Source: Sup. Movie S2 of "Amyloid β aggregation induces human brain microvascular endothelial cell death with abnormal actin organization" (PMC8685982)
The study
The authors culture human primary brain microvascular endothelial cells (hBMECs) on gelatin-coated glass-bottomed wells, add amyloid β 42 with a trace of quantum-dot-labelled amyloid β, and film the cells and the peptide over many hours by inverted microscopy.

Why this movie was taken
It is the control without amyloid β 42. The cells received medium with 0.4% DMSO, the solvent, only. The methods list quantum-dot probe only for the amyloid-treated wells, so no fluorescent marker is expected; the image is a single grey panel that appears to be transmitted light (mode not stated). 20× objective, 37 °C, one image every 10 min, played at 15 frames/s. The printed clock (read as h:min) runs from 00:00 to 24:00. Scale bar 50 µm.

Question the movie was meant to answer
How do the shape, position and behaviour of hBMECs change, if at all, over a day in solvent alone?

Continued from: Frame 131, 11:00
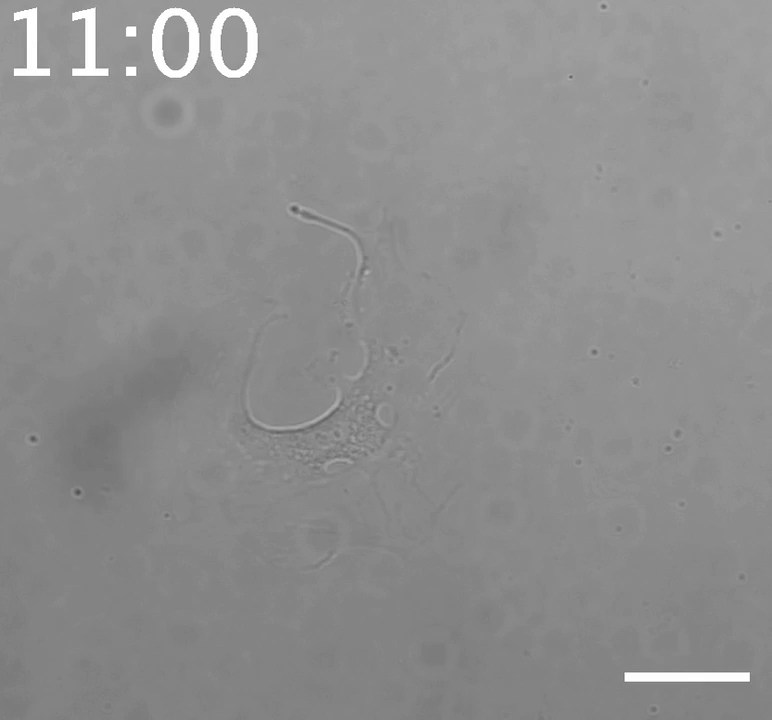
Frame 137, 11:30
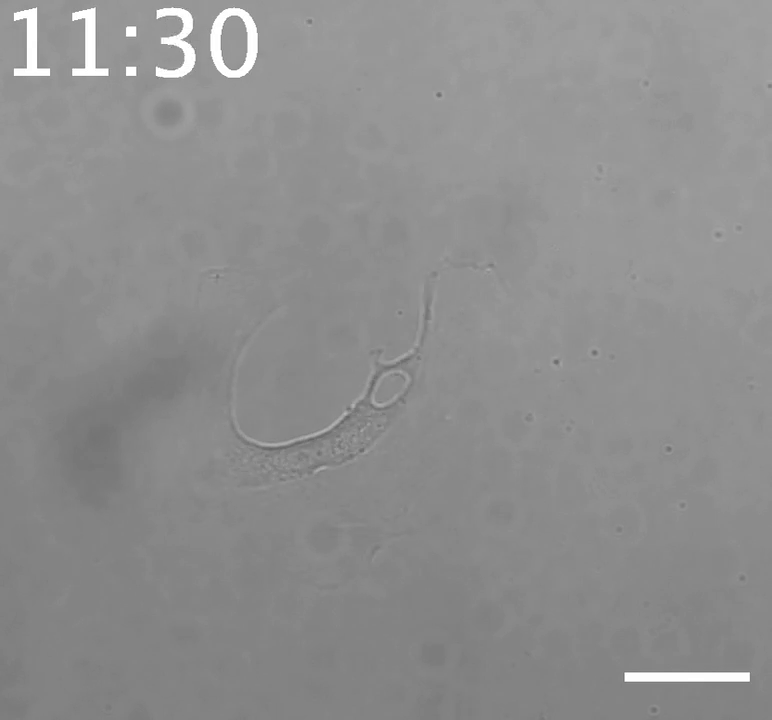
The cell gathers its thick cytoplasm into a taut crescent, draws in its tail and tidies its outer edge. The tail retracted about 38 µm around its bend by 11:10, then straightened; by 11:20 a granular wedge joined it continuously to the body, so the beaded gap at 11:00 had not cut it off. Its later gain in reach was small. Fast retraction followed by straightening fits lost adhesion and actomyosin pull.

The flank and middle windows now share one bay, with only a cusp between their arcs, favouring merger. The bay broadened from about 38 to 57 µm yet kept a smooth, concave edge, as an edge under tension between adhesions would.

A beaded ring appeared beside the tail's base by 11:10 and smoothed at about 12 by 16 µm, while one outer-edge window was lost and the other shrank to a short arc. Ruffle-like lines faded beyond the crescent and appeared near both horns, so protrusion may be shifting there. Whether the new ring is a tunnel or vacuole remains open.

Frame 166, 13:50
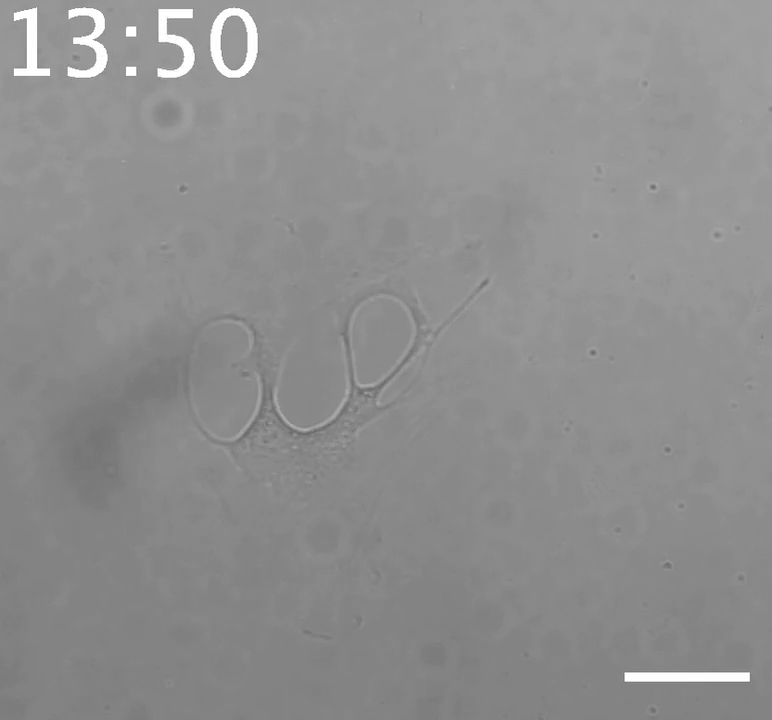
The cell first spreads and closes windows, then thins into a mesh again. By 11:50 the ring beside the tail's base had gone and the tail had given way to a faint, outward-bowed rim. Granular cytoplasm fanned out behind this rim through 12:30, while ruffle-like edges came and went beyond the opposite horn, suggesting actin-driven spreading on both flanks.

New windows then opened in the flattened cytoplasm. One along the crescent's outer edge reached about 32 µm at 12:50 and had nearly closed by 13:20. One flank's ring grew from about 14 µm at 13:00 to 50 by 29 µm; the other, about 18 µm long at 13:30, doubled in length within twenty minutes. The bay between them narrowed from about 57 to 30 µm, squeezing cytoplasm into struts. Openings following spreading fit tunnels widening in a thin, tense sheet, though swelling vacuoles could also crowd the bay.

A spur indents the larger window, perhaps a pinned edge or the remnant of a merger. A thin process near it, about 50 µm long at 13:00, has vanished, while a straight tail has formed opposite. The cell remains attached.

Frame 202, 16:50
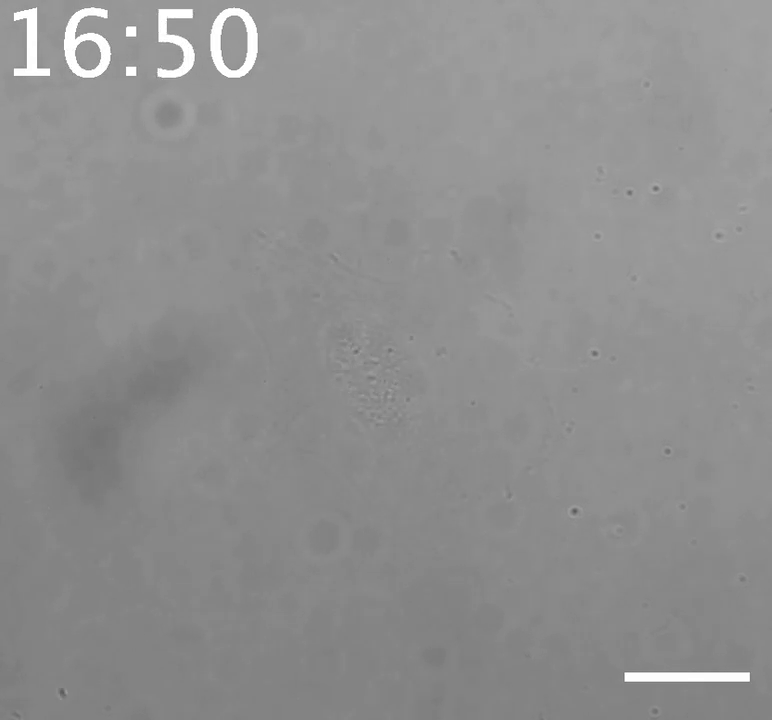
The cell swings from a windowed mesh to a broad, flat sheet, closing every opening I can resolve. By 14:20 one flank window had shrunk to a short arc and the other to a slit between strands. The central bay, still open at its far side at 14:40, was enclosed by 14:50 as a rim bridged crescent and strand, making one opening about 52 by 67 µm with a cusp in its wall. An opening made by enclosing a bay must lie over substrate unless an unseen membrane covered the bay. Its far rim had broken by 15:10, and a smooth, concave edge then bridged the cell's extensions while a tail reached about 60 µm by 16:20.

In the next thirty minutes both the arc and the tail disappeared, leaving dispersed granules in an oval about 35 by 45 µm, shifted roughly 40 µm from 13:50. Faint ruffle-like lines on several sides suggest a thin lamella around it. Actin-driven spreading probably filled the bay as contractile tension relaxed, which fits substrate openings better than vacuoles. Lysis could also lower contrast, but the ruffles argue against it; substrate specks stay sharp, so defocus is unlikely.

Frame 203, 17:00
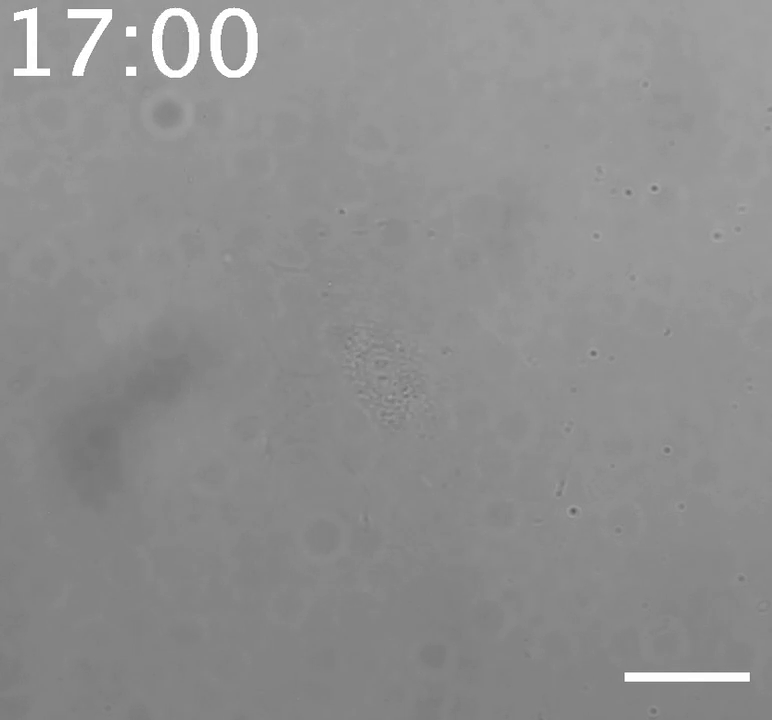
The cell stays spread as a flat, window-free sheet and keeps remodelling its margin, with little movement of its body. The granular cytoplasm holds its oval shape but sits about 5 µm further from the flank nearest the large out-of-focus shadow, while substrate specks move by less than 1 µm. That is a small shift, more like internal repositioning than sustained migration.

The granules now appear to surround a smoother centre containing two small dark bodies. This may be the nucleus with nucleoli, easier to see because the cell has flattened, although a chance gap among organelles could look similar.

The ruffle-like lines beyond the upper end of the oval have vanished, and new short lines lie farther out on that side, roughly 40 to 60 µm from the granules. Such turnover within ten minutes fits actin-driven ruffling at the edge of a broad lamella. It further weakens the lysis alternative, although the true cell boundary remains too thin to trace.

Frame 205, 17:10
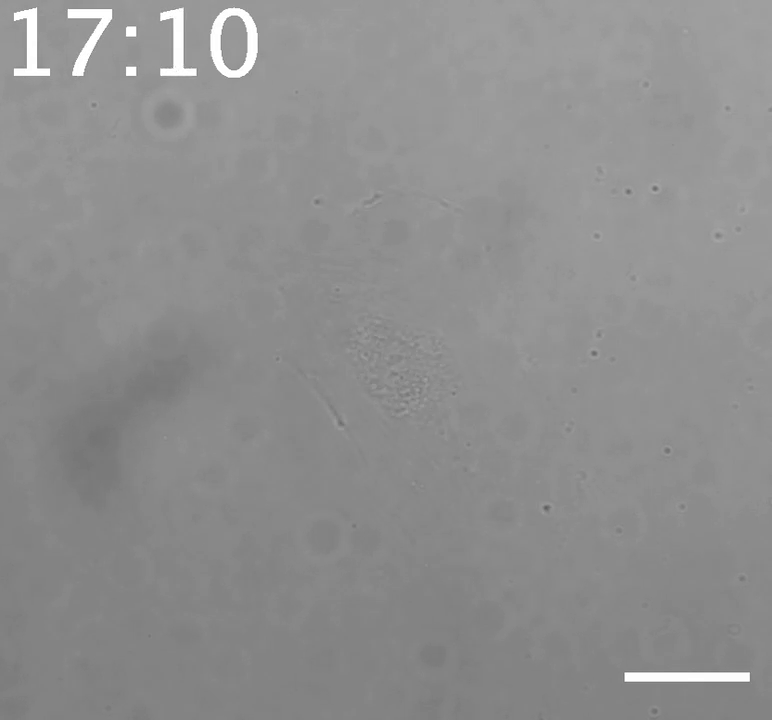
The cell keeps its windows closed while its thick cytoplasm moves again and its thin margin becomes easier to see. The granular mass shifted about 8 µm further from the shadow-side flank and widened from roughly 32 to 43 µm, while fixed substrate specks stayed put. This second step in the same direction makes slow translocation more plausible than my last note allowed, although the cell's full outline is still invisible.

Short ruffle-like lines beyond the upper end have given way to a bowed, broken edge about 43 µm across, nearly 50 µm from the granules. It probably marks an actin-rich lamella folding upward. On the trailing flank a straight line with a compact dark end has appeared, perhaps a margin pulled taut by actomyosin or a membrane fold. Faint parallel streaks between granules and margin could be contractile actin bundles or wrinkles.

The smooth, nucleus-like centre is no longer distinct, so that identification stays tentative.

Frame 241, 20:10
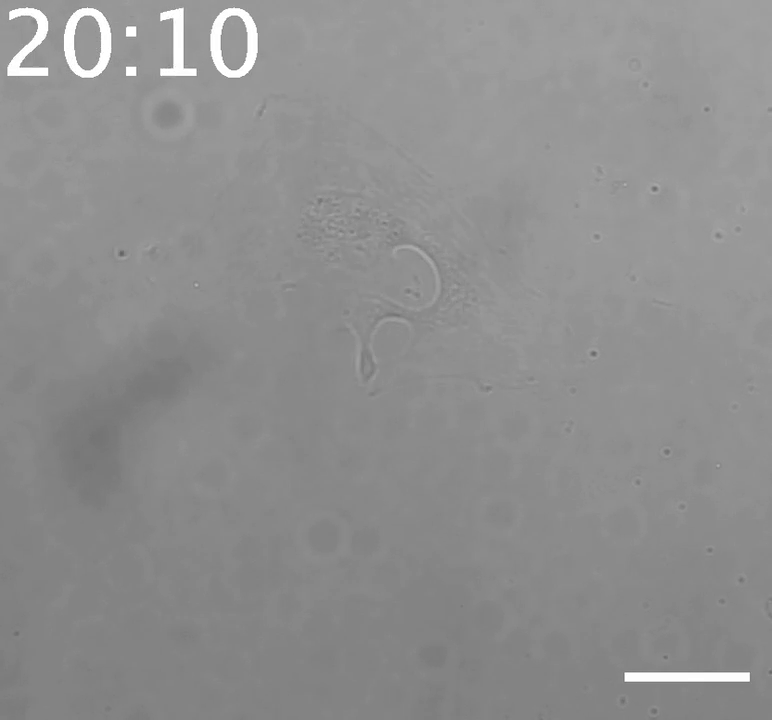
The cell abandons its flat, closed state, reopens windows and translocates, carrying its granular cytoplasm about 60 µm toward the side where the bowed lamella edge had appeared. A long concave trailing margin showed at 17:40, but most of the travel came between 18:10 and 19:40, at roughly 35 µm/h. The lamella probably led while actomyosin pulled the body after it, so the path bent away from the direction I inferred at 17:10.

By 18:40 a window had opened beside the granules; by 19:10 it had shrunk to a small arc, and a straight rear strand had formed. At 19:40 the cytoplasm was a taut crescent, with fine spikes on its concave edge that look like retraction fibres left on substrate. They favour an open bay over a vacuole. The strand had faded to a clump near its old foot, probably a surviving adhesion, because a forked process now ends there. Cytoplasm has since spread back around two rounded openings. This vigorous remodelling effectively rules out lysis at 16:50.

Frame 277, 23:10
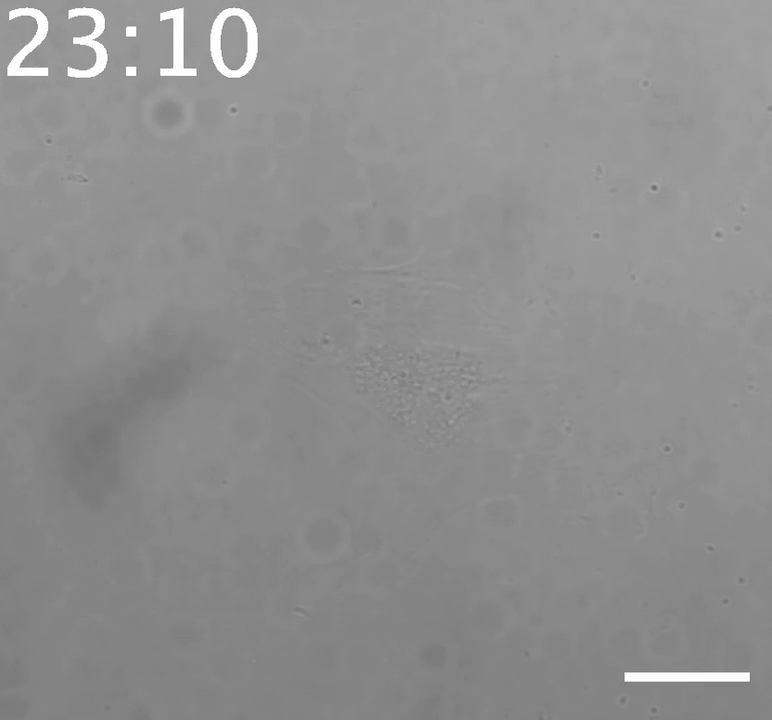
The cell closes its windows again and reverses, carrying its granular cytoplasm about 75 µm back across ground the openings had occupied, while fixed substrate specks stay put. By 20:30 the forked process had lost its foot, and one smooth bay about 55 µm long had replaced the two rounded openings, with a free-ended, spindle-thickened strand along one side. Release of that adhesion probably let the strand recoil. The bay and strand, still sharp at 20:50, were gone by 21:00, leaving two flat granular patches that joined into one band by 21:40, as rapid retraction plus actin-driven spreading would produce.

A curved line, visible from 21:20 where the cell had been, followed the granules by about 25 µm, mostly before 22:40. It is probably the trailing margin or a taut fold; parallel streaks ahead of it could be actin bundles or wrinkles. The body slowed and compacted into a wedge. The former front has therefore become the rear, so the earlier translocation reflected transient polarity, again in solvent alone.

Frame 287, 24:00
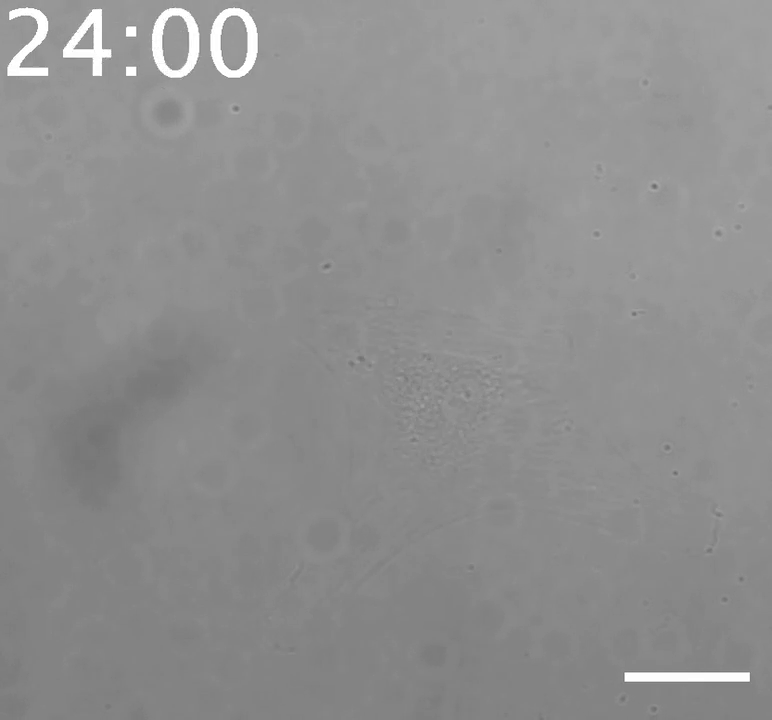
The cell ends the day as a flat, closed sheet still moving slowly: its granular cytoplasm shifted about 10 µm further from the shadow-side flank in fifty minutes, and no windows reopened. The line trailing behind it moved inward about 12 µm by 23:40, then faded, and the dark granules at that flank moved roughly 16 µm with the body, probably as the rear drew in under actomyosin tension.

On the lower flank, a faint arc present throughout the interval has sharpened to at least 60 µm long and bows toward the cell, as a margin pulled taut between adhesions would, though a membrane fold could look similar. Flattened granules frame a smooth oval with a dark central body, traceable since 23:10, so this is probably the nucleus with a nucleolus.

Across 24 hours in solvent, this cell survived while repeatedly opening and closing windows, spreading, retracting and reversing direction. Such behaviour alone cannot mark amyloid injury, although one cell, without a DMSO-free comparison, cannot exclude a DMSO contribution.

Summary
This isolated brain endothelial cell appears to alternate between actin-driven spreading, which fills and flattens its thin cytoplasm, and tension, which widens openings and draws thick cytoplasm into rims and struts. The molecules are inferred; the movie shows only shape. The cell began with three compartments (00:00), which gave way to one opening about 145 by 67 µm by 02:10. That opening then partly closed, and from 03:20 the cell became a changing mesh. Struts thinned, bent and separated while adhesions apparently released, notably around 10:00 and 11:00. By 14:50 a bay had been enclosed as a new window, which broke open again by 15:10. By 16:50 every resolvable window had closed. The cell then moved about 60 µm, mostly between 18:10 and 19:40, reopening windows on the way, and reversed by about 75 µm by 23:10 as they closed again. It ended flat at 24:00 with a probable nucleus visible. Fixed specks, interiors as quiet as bare substrate (02:10), free-ended rims, the enclosed bay and probable retraction fibres favour openings onto substrate over vacuoles, but do not prove it.

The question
The movie answers partly. In solvent alone, this cell changed shape continually, from windowed ring (02:10) to strut-linked mesh with a tail (10:40) to flat sheet (16:50, 24:00). Its granular body made excursions of tens of micrometres, including a reversal, and finished about 60 µm from its start. I saw no division, lasting rounding or lysis, and spreading and remodelling after 16:50 show that it survived. The answer is clear for this cell but not for hBMECs generally: only one is followed, it has no neighbours, and its thin margin is often invisible. Without a DMSO-free culture, solvent effects cannot be separated from baseline behaviour. In the paper's 10 µM amyloid movie (S3), a cell is already ring-shaped in the first frame, so windows there also precede filmed aggregation; a fuller comparison needs matched cell counts.

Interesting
1. The windows open, enlarge and close repeatedly (00:20–00:50, 02:10, 10:00–10:30, 16:50). They could be transcellular tunnels in a tense sheet or, as at 14:50, enclosed bays; I am moderately confident, with vacuoles as the alternative for some. Known endothelial tunnels form in toxin-treated cells with weakened RhoA signalling, reach only about 10 µm in radius, and are held in check by an actomyosin cable (PMC5490010), so these much larger windows may differ. Membrane dye, extracellular fluorescent dextran and confocal sections would distinguish openings from vacuoles. Myosin inhibition would show whether contraction pulls windows open, in which case they should shrink, or restrains them, in which case they should enlarge.

2. Loss of apparent anchors precedes large rearrangements (10:00–10:40, 11:00, 20:10–21:00). Single adhesions may hold the mesh open and restrain the body. I am fairly sure of the order of events, less of the cause. Labelled paxillin and laser cutting of single struts would test whether release triggers recoil and closure.

3. The cell alternates between windowed and flat states and reverses direction (16:50–24:00), perhaps through shifting Rho and Rac activity or because no neighbour stabilises polarity. I have low confidence in either cause, having one cell and few cycles. Activity biosensors, and tracking many sparse and confluent cells with and without DMSO, would test both.

